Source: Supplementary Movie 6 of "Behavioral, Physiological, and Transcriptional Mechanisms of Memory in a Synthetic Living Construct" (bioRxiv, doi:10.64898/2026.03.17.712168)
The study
The authors work with basal Xenobots, self-propelled, roughly spherical bodies that form from pieces of Xenopus laevis embryonic ectoderm (animal caps), with no sculpting, scaffold or genetic editing. They have no nerves or muscles and move by cilia on multiciliated surface cells. The authors study how they move and respond to chemical stimuli.

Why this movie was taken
It is part of the baseline description of movement, with no stimulus. It shows one mature (day 7) Xenobot of the motion class called "spinner" (label at top), in 0.75X MMR with fine carmine particles in a glass depression slide, filmed under a dissecting microscope at 33 frames per second. The single panel is a computed particle image velocimetry (PIVlab) map, said to cover 40 frames. Colour gives flow speed, from dark blue (near 0) to dark red (12 × 10⁻⁵ m/s); black arrows give local flow direction. Small orange marks are not explained. There is no scale bar or clock, and the playback rate is not stated.

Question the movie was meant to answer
Where around the Xenobot does fluid move, how fast and in which direction, and does this pattern change over time?

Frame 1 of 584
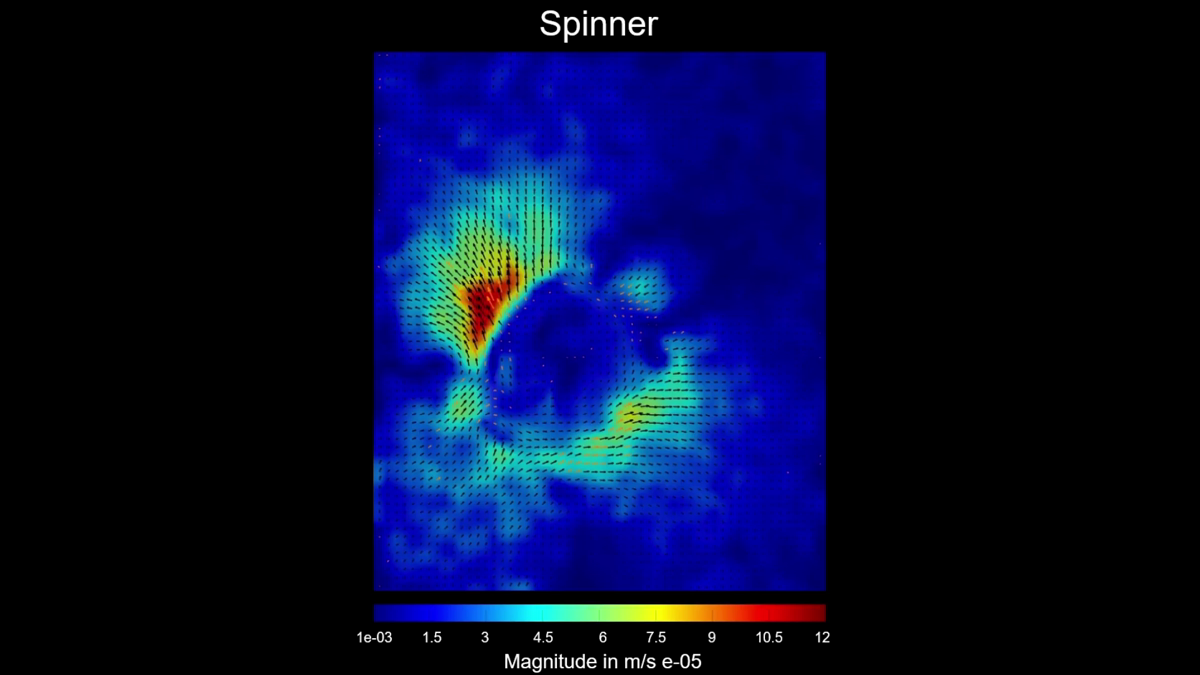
A mature Xenobot is driving water past itself with the multiciliated cells on its surface. In Xenopus epidermis, each such cell carries many motile cilia whose polarised, coordinated strokes push fluid along the tissue, and in a free body the reaction to that push moves the body itself. With no nerves or muscles, its motion should depend on where these cells sit, which way their cilia beat, and how the forces add up: a net force gives translation, while a net torque gives spinning. Carmine particles carried by the water let velocimetry map this output without any stimulus, to test whether the pattern holds steady over time.

At this moment the flow is strongly uneven. One flank drives a fan-shaped outward jet, reaching roughly 105–120 µm/s next to the surface. The opposite flank carries a slower stream along the body, mostly 40–75 µm/s, and two small patches, one beside the jet and one across the body, flow toward it. Other stretches of the margin are nearly still. Ciliary drive is therefore probably patchy or unevenly aligned, although cilia are not resolved.

Just inside the outline, slower vectors run counterclockwise, as viewed, along the edge. Velocimetry can track body texture as well as particles, so these probably already report the Xenobot turning.

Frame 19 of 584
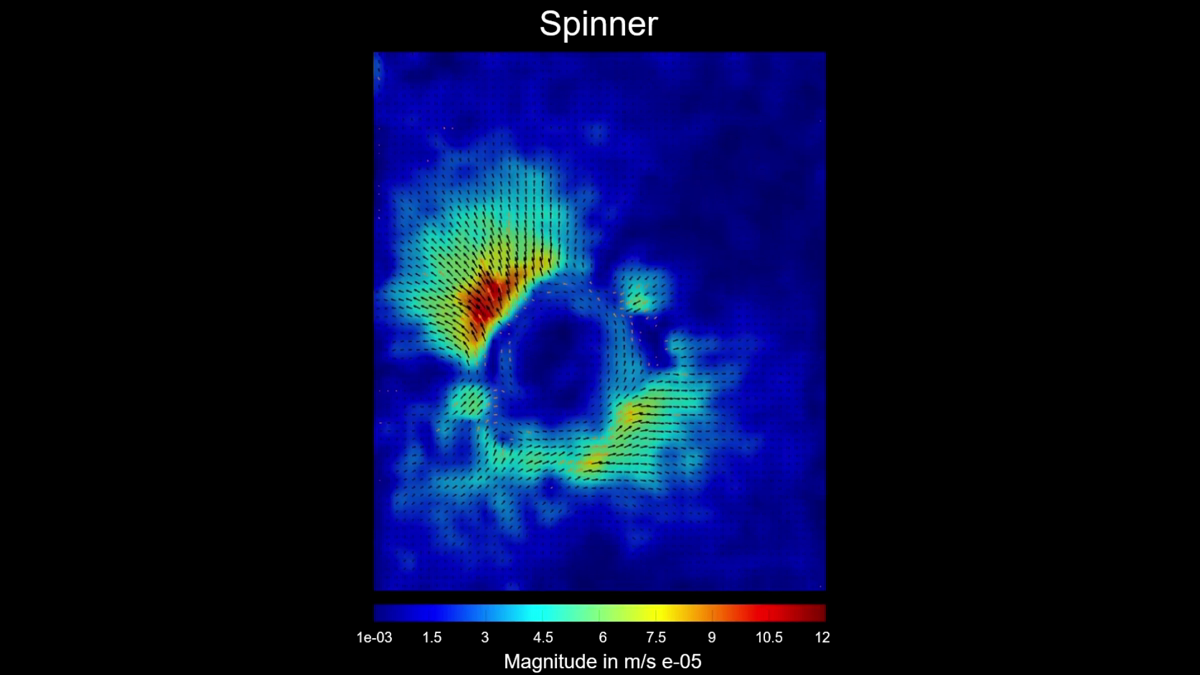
The Xenobot keeps the same lopsided pumping pattern: the jet stays anchored to one flank, still peaking above 105 µm/s, and the slower stream still runs along the opposite flank. The movie holds each velocimetry map for about 15 frames, so this is just one map later and the persistence is short-term. It fits ciliary drive set by fixed cell positions and beat axes. The local output shifts modestly. The jet's fastest core shrinks while faster flow extends along the neighbouring margin, and a second peak of about 75–80 µm/s sharpens in the opposite stream. Changes in ciliary beating or uneven particle seeding could each cause this.

Inside the outline, a slow centre is now ringed by faster motion, about 20–35 µm/s, whose vectors follow the edge in one sense, counterclockwise. A body spinning about its centre should look like this, since surface speed rises away from the axis. Smoothing from adjacent water cannot explain it beside the main jet, where the inner vectors run against the water outside.

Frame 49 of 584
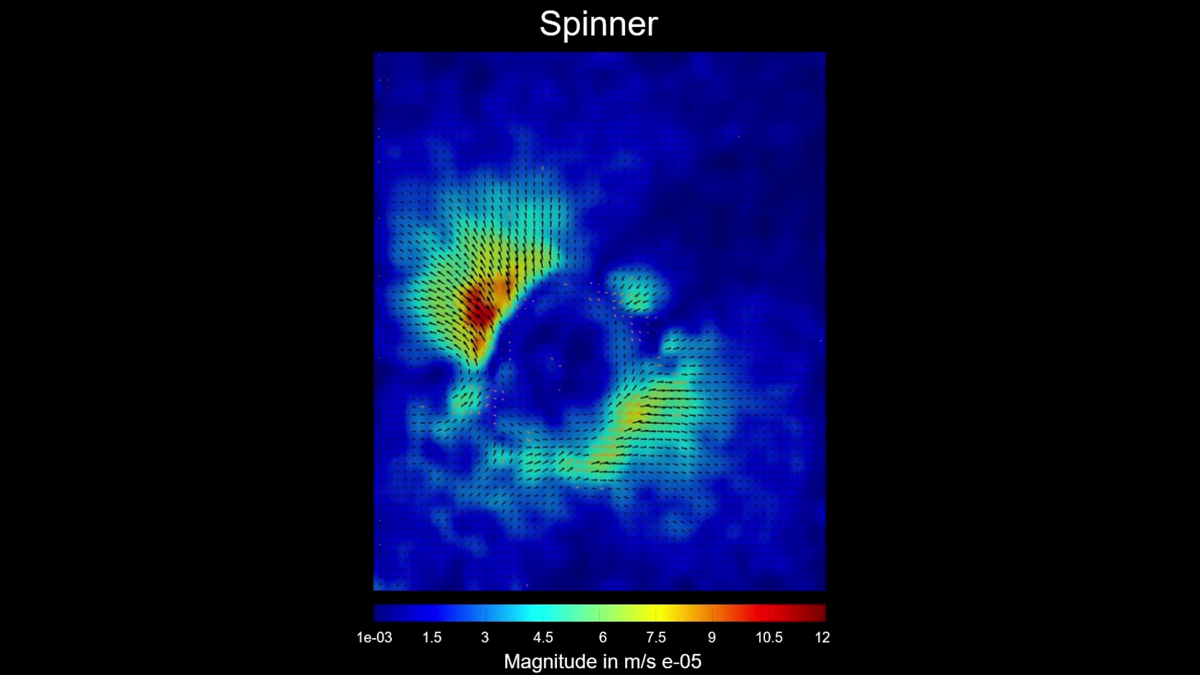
The Xenobot sustains the same pumping pattern across two further map updates: the strongest jet still leaves one flank, its fastest core slightly displaced along the margin and still above 105 µm/s. In the stream opposite, the two peaks soften into a more continuous band of roughly 70–80 µm/s. Its vectors point toward the body only at the end nearest the jet; further on they follow the margin and then swing off it. This side is therefore probably a second outflow fed by water drawn in at its upstream end.

If the maps come from consecutive frames at 33 per second, these updates span only about 0.06 s, roughly one or two beats of Xenopus epidermal cilia at rates known from other work. A stable layout is then expected, and the small changes may reflect beat timing or velocimetry noise.

Motion along the inner margin drops and then partly returns, but its vectors keep the same counterclockwise sense. That supports rotation tracked with varying success, although the interval is too short for the outlets to have moved measurably around the body.

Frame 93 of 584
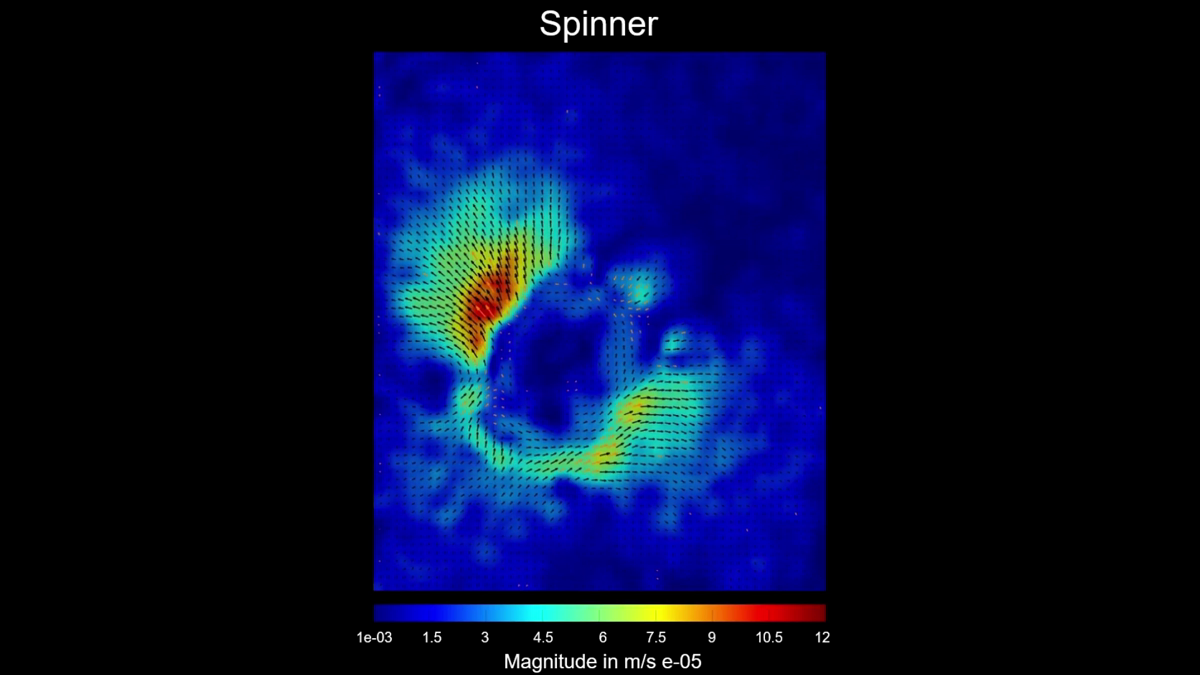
The Xenobot keeps driving its strongest jet from the same flank across two more map updates, with a core still above 105 µm/s that now stretches further along the margin. Cilia on neighbouring cells may be contributing more evenly, or the timing of their beats may simply differ between maps.

The clearest change is on the opposite side, where separate patches join into a band, mostly 45–75 µm/s, curving closely around the body. Water enters it near the jet, follows the margin, then leaves the body further on. Edge-following flow could come from cilia beating along the surface, or from the turning body dragging water with it, since this stream runs in the same sense as the motion inside the outline.

That inner motion, roughly 20–35 µm/s, now borders more of the slow centre and again runs counterclockwise on every side where it can be read. This strengthens the rotation reading, though the outlets have not yet moved clearly around the body. The small inflow patch shrinks, but the unexplained marks crowding it may be interpolated vectors, so I would not infer weaker ciliary beating.

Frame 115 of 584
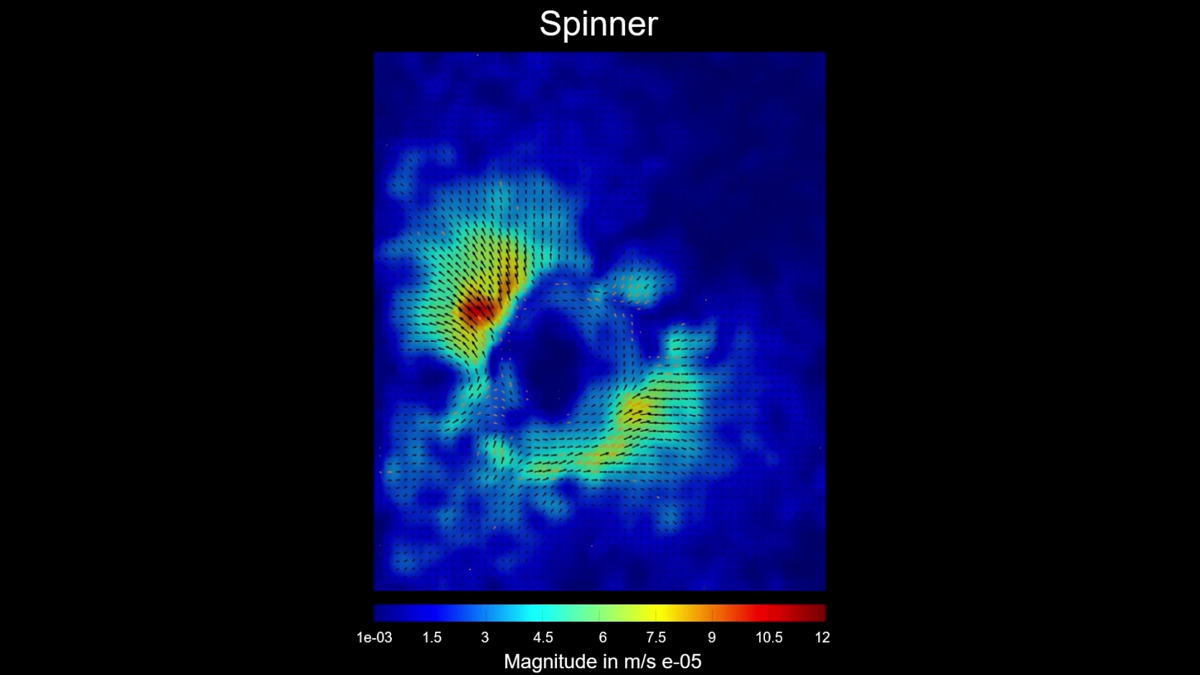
The Xenobot keeps both pumping regions active, but the drive within each redistributes slightly over two map updates. The main jet's core, still above 105 µm/s, contracts to a smaller patch of the same flank. In the opposite stream the upstream peak softens, leaving the strongest flow, about 80 µm/s, where the water turns off the body.

The curved band also breaks up near the junction between the two regions, where slower, patchy flow of about 25–45 µm/s appears. A turning body dragging water would be expected to give a more continuous band, so separate groups of multiciliated cells are a likelier main driver.

The whole arrangement has now turned about 3° counterclockwise since the start, the same sense as the vectors just inside the outline. That is small, but larger than the map-to-map scatter of about 1°. The Xenobot is therefore probably spinning and carrying its outlets round with it, as expected if they are set by cells fixed in its surface.

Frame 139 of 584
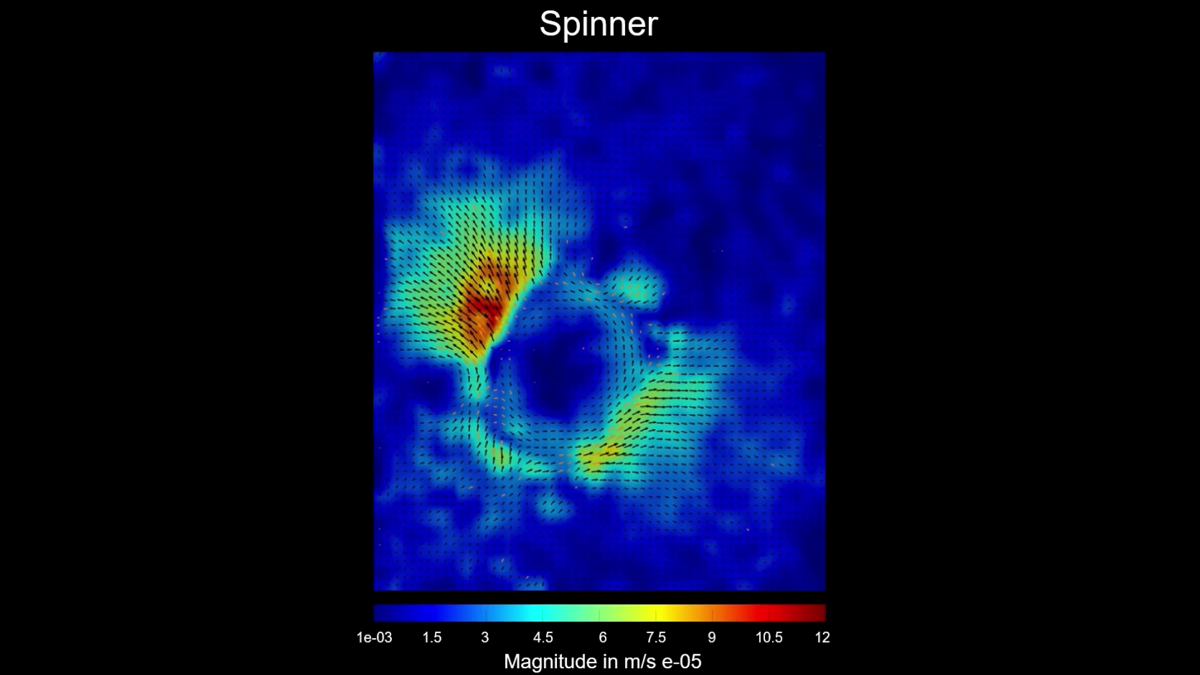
The Xenobot holds its overall pumping layout while flow within each region fluctuates from map to map. The main jet's core, above 105 µm/s, first stays compact and then lengthens along the same flank. In the opposite stream, the fastest flow, about 80 µm/s, returns to the upstream part, reversing the last shift, so I would not read these peaks as cell groups switching on or off. Beat timing or velocimetry noise is enough to explain them.

The small inflow patch persists and in one map is mostly free of the unexplained marks, which supports real flow toward the body, probably replacing expelled water.

Edge-following motion inside the outline dims on some sides, then returns as an almost complete counterclockwise ring of about 20–35 µm/s. At this scale viscosity dominates and motion follows force almost instantly. Since both outer streams stayed strong and the remaining inner vectors kept their direction while the ring dimmed, intermittent tracking of the body is likelier than the body stopping.

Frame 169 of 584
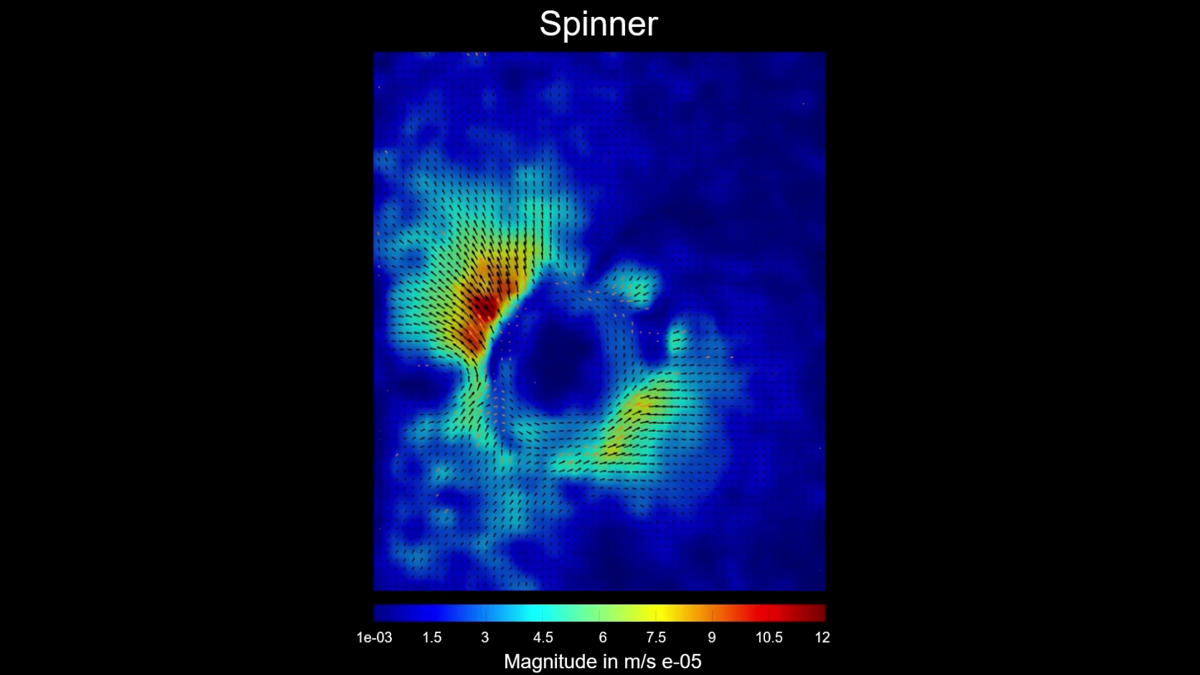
The Xenobot's main jet dips and recovers over two map updates. Its peak falls to roughly 90-100 µm/s, then returns above 105 µm/s on the same flank, so the multiciliated cells there probably kept beating, and beat timing or particle tracking may explain the dip. The opposite outflow narrows, and its fastest part, about 75-80 µm/s, moves downstream again, another back-and-forth shift.

The more informative change is at the junction between the outflows. The bright patch hugging the margin fades, while slower water, about 25-40 µm/s, moves over a wider area beyond it. Its arrows point toward the body, then divide, some heading to the main jet and some to the opposite stream. I had treated this junction mainly as a gap in drive; it is probably also a supply region. With the small inflow patch across the body, it suggests two intakes alternating with two outlets.

That layout would replace expelled water, but does not by itself explain spinning. The layout has turned about 4° counterclockwise since the start, so the torques do not cancel.

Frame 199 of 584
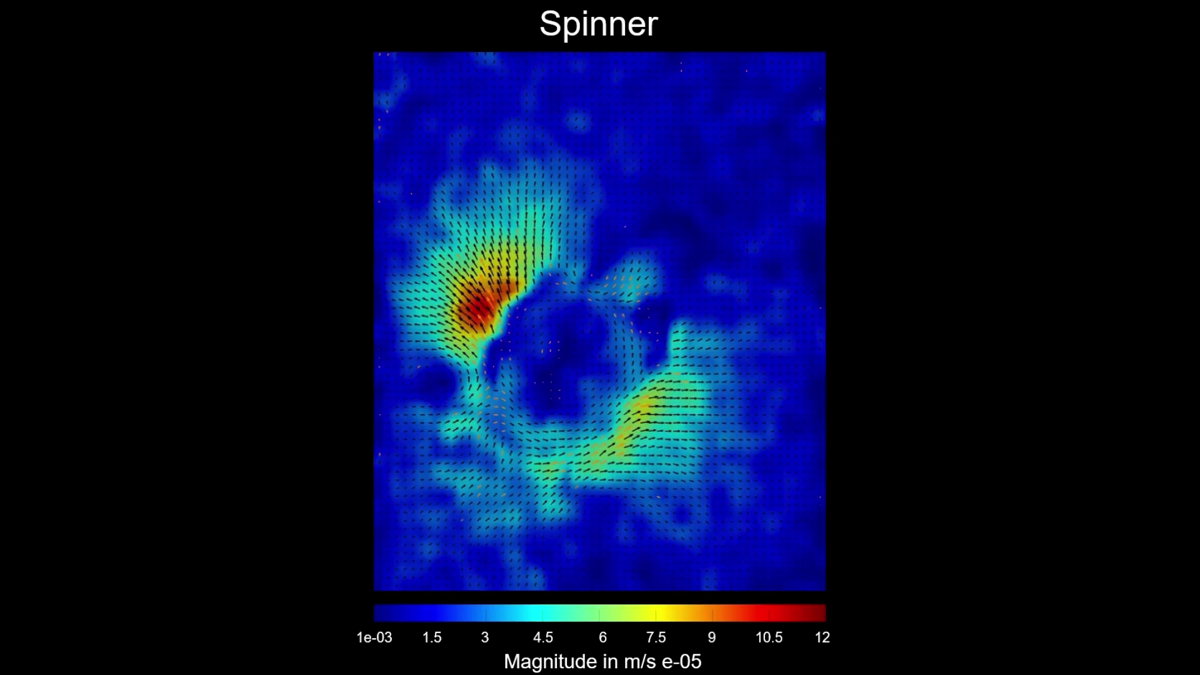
The Xenobot keeps its two-outlet, two-intake layout across what is a single map update, but the balance between the outflows shifts slightly. The main jet's core stays above 105 µm/s on the same flank while shortening, and its fan reaches less far. The opposite outflow broadens: its peak stays near 75-80 µm/s, but water at about 45 µm/s now fills more of the space beyond it and connects along the margin to a formerly separate patch. A real switch in ciliary drive is hard to argue from one map, and different beat timing or particle coverage remains likelier.

Both intakes remain, although the small one slows from about 45 to 35 µm/s.

Distant water also becomes speckled, with patches of about 10-20 µm/s, and the slow centre inside the outline breaks up similarly. That probably reflects tracking noise. It makes the centre's speed weak evidence by itself; the shared direction of the vectors around it is the better sign of body rotation.

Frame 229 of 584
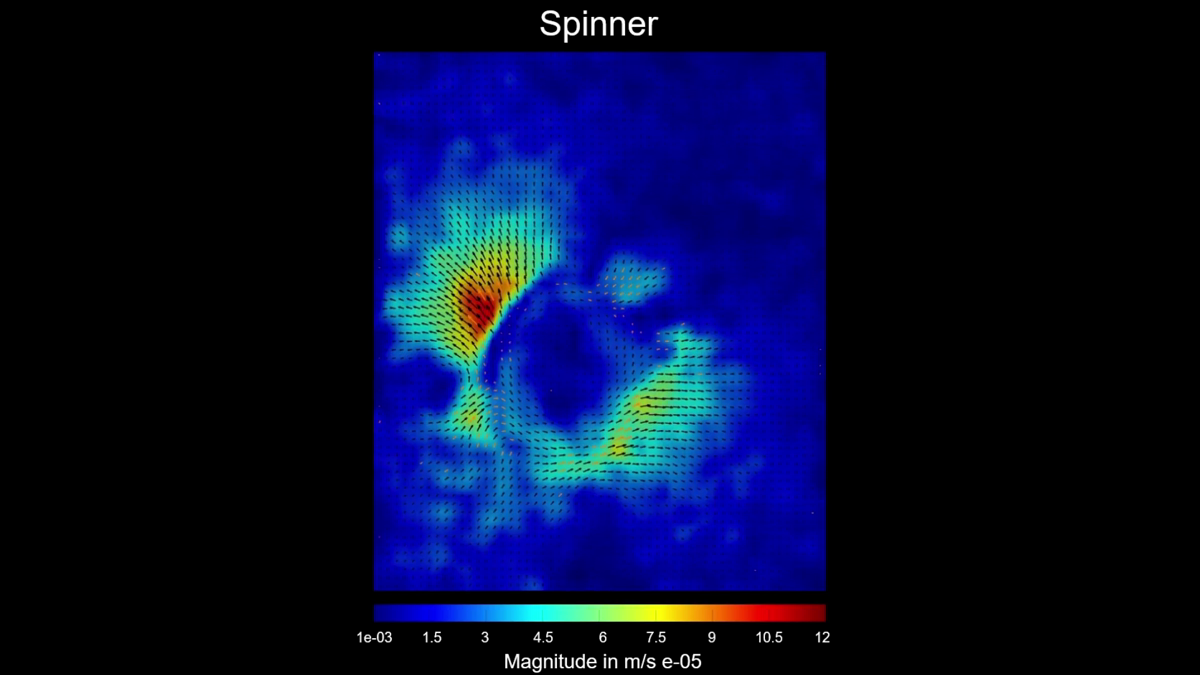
The Xenobot keeps both outlets and both intakes running over two map updates. The intake beside the main jet strengthens: water against the margin now reaches about 65-75 µm/s, having first appeared as a strip joined to the jet and then as a distinct patch. Its arrows point mostly toward the body, so incoming water probably accelerates as nearby cilia draw it in. A similar patch there faded earlier, so this is more likely fluctuation than newly recruited cells.

A slow spot persists between this intake and the main jet, with inward flow on one side and outward flow on the other. It is probably the centre of an eddy, so some expelled water may recirculate.

The jet's core stays above 105 µm/s, while the opposite outflow's peak again splits in two. Distant speckle clears at the first update while pumping continues, supporting tracking noise. Taken together, the outlets and intakes have now turned about 5° counterclockwise since the start, in roughly 0.4 s if maps are consecutive. The spin is slow, but it is visible in the flow pattern.

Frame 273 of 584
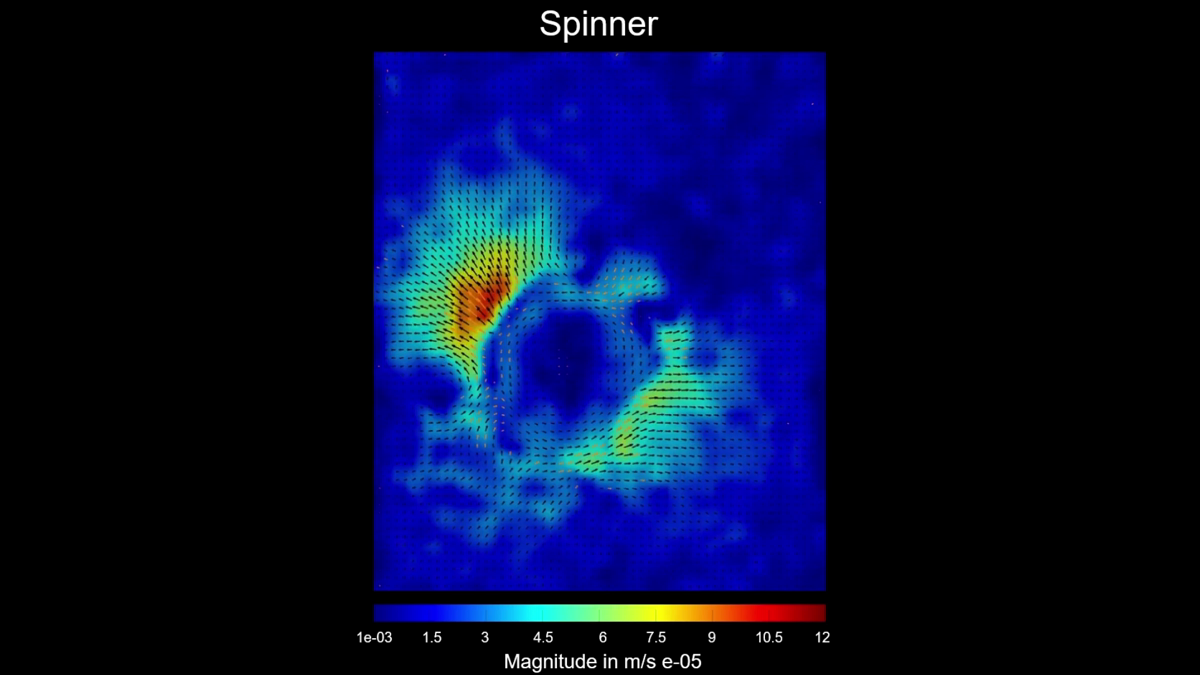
The Xenobot keeps its two outlets and two intakes working through three map updates, with fluctuating strength and a small shared shift round the body. The main jet's core broadens, then contracts to a smaller patch near 105 µm/s on the same flank. The opposite outflow climbs to about 80-85 µm/s, then eases to about 65-75 µm/s. The intake beside the jet falls to roughly 45 µm/s, which supports fluctuation over newly recruited cells. Slower water still fills the area beyond it, so supply there probably continues.

Edge-following motion inside the outline forms a ring, dims over much of the margin, then returns almost complete at about 20-35 µm/s. It dimmed just when the opposite outflow peaked, so smoothing from that stream cannot be the whole explanation. Where vectors remain they still run counterclockwise, so the ring probably reports body motion, captured best when surface texture is tracked well. The pattern outside has turned about 6° in the same sense since the start, as it should if the pumping cells are carried round with the body.

